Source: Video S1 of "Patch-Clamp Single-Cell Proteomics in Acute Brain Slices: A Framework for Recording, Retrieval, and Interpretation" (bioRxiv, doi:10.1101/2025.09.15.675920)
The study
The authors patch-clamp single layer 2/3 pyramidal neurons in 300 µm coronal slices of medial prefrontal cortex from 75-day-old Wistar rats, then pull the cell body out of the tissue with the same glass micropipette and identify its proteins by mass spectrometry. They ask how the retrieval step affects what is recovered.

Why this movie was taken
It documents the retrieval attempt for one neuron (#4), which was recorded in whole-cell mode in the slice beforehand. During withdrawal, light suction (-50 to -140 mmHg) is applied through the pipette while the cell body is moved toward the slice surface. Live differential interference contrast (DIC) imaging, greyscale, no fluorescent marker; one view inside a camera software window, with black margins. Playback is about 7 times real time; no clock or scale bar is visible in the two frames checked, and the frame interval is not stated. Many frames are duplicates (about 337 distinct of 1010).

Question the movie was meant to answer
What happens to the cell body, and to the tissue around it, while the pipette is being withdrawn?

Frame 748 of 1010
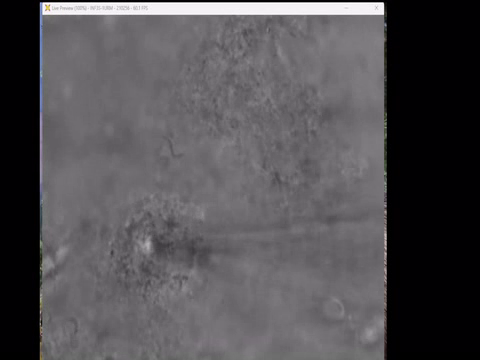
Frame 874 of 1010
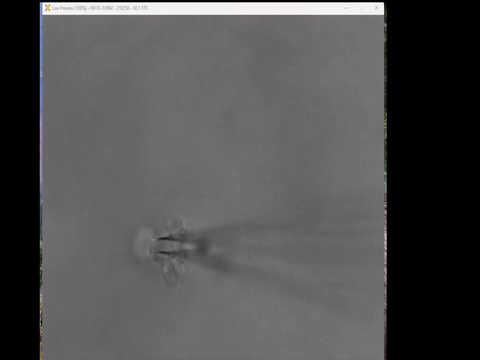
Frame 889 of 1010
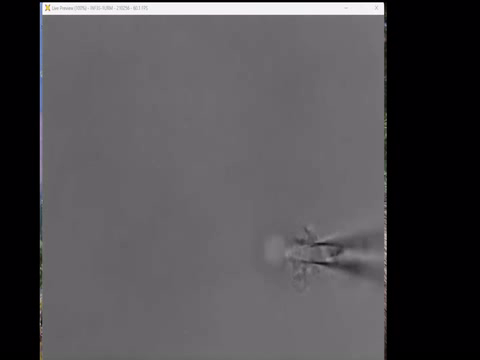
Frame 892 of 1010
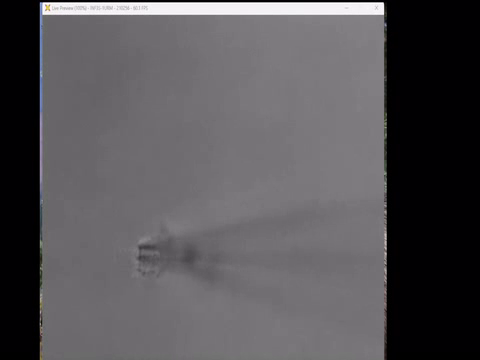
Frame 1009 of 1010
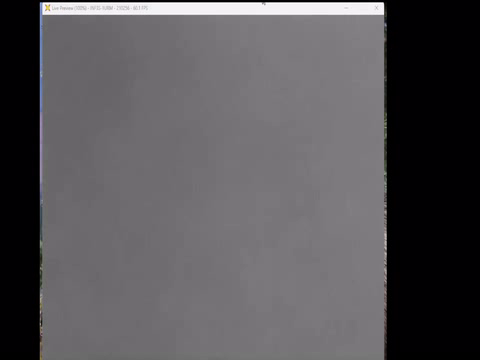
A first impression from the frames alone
Torn material clings to the outside of the glass while the freed soma looks bare. Frames show: at 865, 874, 889, 922 and 951 the ragged material sits along the outer pipette walls behind the opening. The body ahead of the opening keeps a smooth rim with no visible tags. Established: glass that has been pushed through a slice can pick up neighbouring material. Inference: much of the co-retrieved material, and perhaps part of the force that raised the collar, may come from neuropil stuck to the glass and not from processes of the target. The notes mainly credited entangled neurites. This matters because contamination on the outer glass could be reduced without changing how the cell is held.

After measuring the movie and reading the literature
Tissue scraps beside one withdrawn pipette
In one of four filmed retrievals, scraps of tissue left a rat brain slice packed beside the glass pipette just behind the captured nerve cell, whose front looked clean; where the scraps came from and what held them there was not tested.

The tests that would name the cause could not be run: no movie shows a pipette withdrawn without a cell, nothing is labelled, and no outer-wall rinse was analysed. What follows is one filmed cell out of four.

In Video S1 the freed neuron #4 does not leave the slice alone. Granular and ring-shaped material lies beside both glass walls, from the mouth to about 30 pixels behind. The front and sides of the soma are nearly free of texture, while the lower rear sector is 55-83% textured; the upper rear is not. The first reader's description holds, with limits: the soma is out of focus in several cited frames, the lower material begins beside its base, and fine neurites would be invisible.

From frame 913 to 951 tip, soma and both deposits shift together within a pixel; agreement is looser in other frames and fails where focus is lost. Similar material, with a similar ring, is beside the tip inside the raised collar in frames 519-745, so part of the collar probably stayed on. The ring was not tracked across the gap.

The other three movies do not repeat it. In S4 (#1) a collar slides off the soma and the pipette emerges clean. In S3 (#6) tissue surrounds the shaft and is almost all left behind. S2 (#7) carries specks. Lower-wall textured area is larger in S1 (0.54-0.80 against 0.19-0.38), but upper-wall values overlap and mean lower-wall texture touches S2. Raised tissue thus left a clear deposit in one of three cases, which speaks against glass adhesion as a sufficient cause. S3 permits some drag by the shaft, but a rounded body sits at its mouth earlier, so it is no cell-free control. Adhesion, wedging behind the soma, and the target's own folded-back processes all remain possible.

The authors state generally that adherent structures accompany the soma. The passages, captions and figures 1-6 that I opened do not show or describe these scraps; Figure 7 and six untitled images were not opened. The tip was snapped into the digestion well, so the scraps could enter the sample, but no link to protein yield appears: #1 and #7 gave more proteins than #4.

The risk itself is known. Patch-seq work attributes foreign transcripts to pipette contact with neighbouring processes, and single-neuron lipidomics inspected captured somata for glia and used sham pipettes. What remains is a single clear visual example.

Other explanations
1) The target's own dendrite stumps or surface processes folded back along the glass, about 25%. For: the lower cluster starts at the soma base. Against: material reaches about 30 px back on both walls and no tag is seen on the forward rim. No fill to decide.
2) Membrane or contents squeezed out around the seal, about 8%. Against: stable spiking of #4 is reported during retrieval and the soma outline is intact, although Fig. 3C shows its capacitance falling, which means membrane was lost or disconnected.
3) Focus illusion, about 5%. Applies to 859-869, not to 877, 891, 913 or 951.
4) Optical or compression artefact, about 2%. Against: the material keeps its form and moves with the tip.
Collar force: untested. S3 frames 959-965 show tissue along about 45 px of shaft with no large protruding soma, which allows some drag by the shaft; but a small rounded body is at the mouth in 901-911, so it is not a cell-free case.

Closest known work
Nearest: PMC5509708 (opened). Whole somata pulled from slices by patch pipette for lipidomics, inspected to be free of glial material, with sham-capture pipettes dipped into the slice and withdrawn. Same method, same worry, and already close to the proposed control; it reports a clean cell.
PMC6187980 (opened): off-target transcripts in slice Patch-seq, attributed to the pipette passing through processes of adjacent cells on the way to or from the soma.
PMC10374462 (opened): microglial transcripts reasoned to come from pipette contact with nearby processes.
PMC5499043 (opened): pipettes may pick up extracellular debris in vivo.
PMC8428855 (opened): retraction and contamination scoring.
PMC7004989 (opened): nothing on adhering tissue in the passages returned.
Left as new: only the visible position of the scraps in one proteomics retrieval.

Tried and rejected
Upper-wall texture as a separator of movies: rejected, ranges overlap. Lower-wall mean texture: touches S2. Frames 829-837 and 859-869 as evidence of a bare soma: rejected, soma defocused. S3 as a cell-free control: rejected, a rounded body is at the mouth in 901-911. Scraps explaining protein yield: not supported; #1 has a clean pipette and the most proteins, and #7 (specks only) exceeds #4 (Fig. 5A). Glass adhesion as the force raising the collar: not supported by S4, and untestable without an empty-pipette withdrawal. Not run: tracking of the ring from 745 to 859.

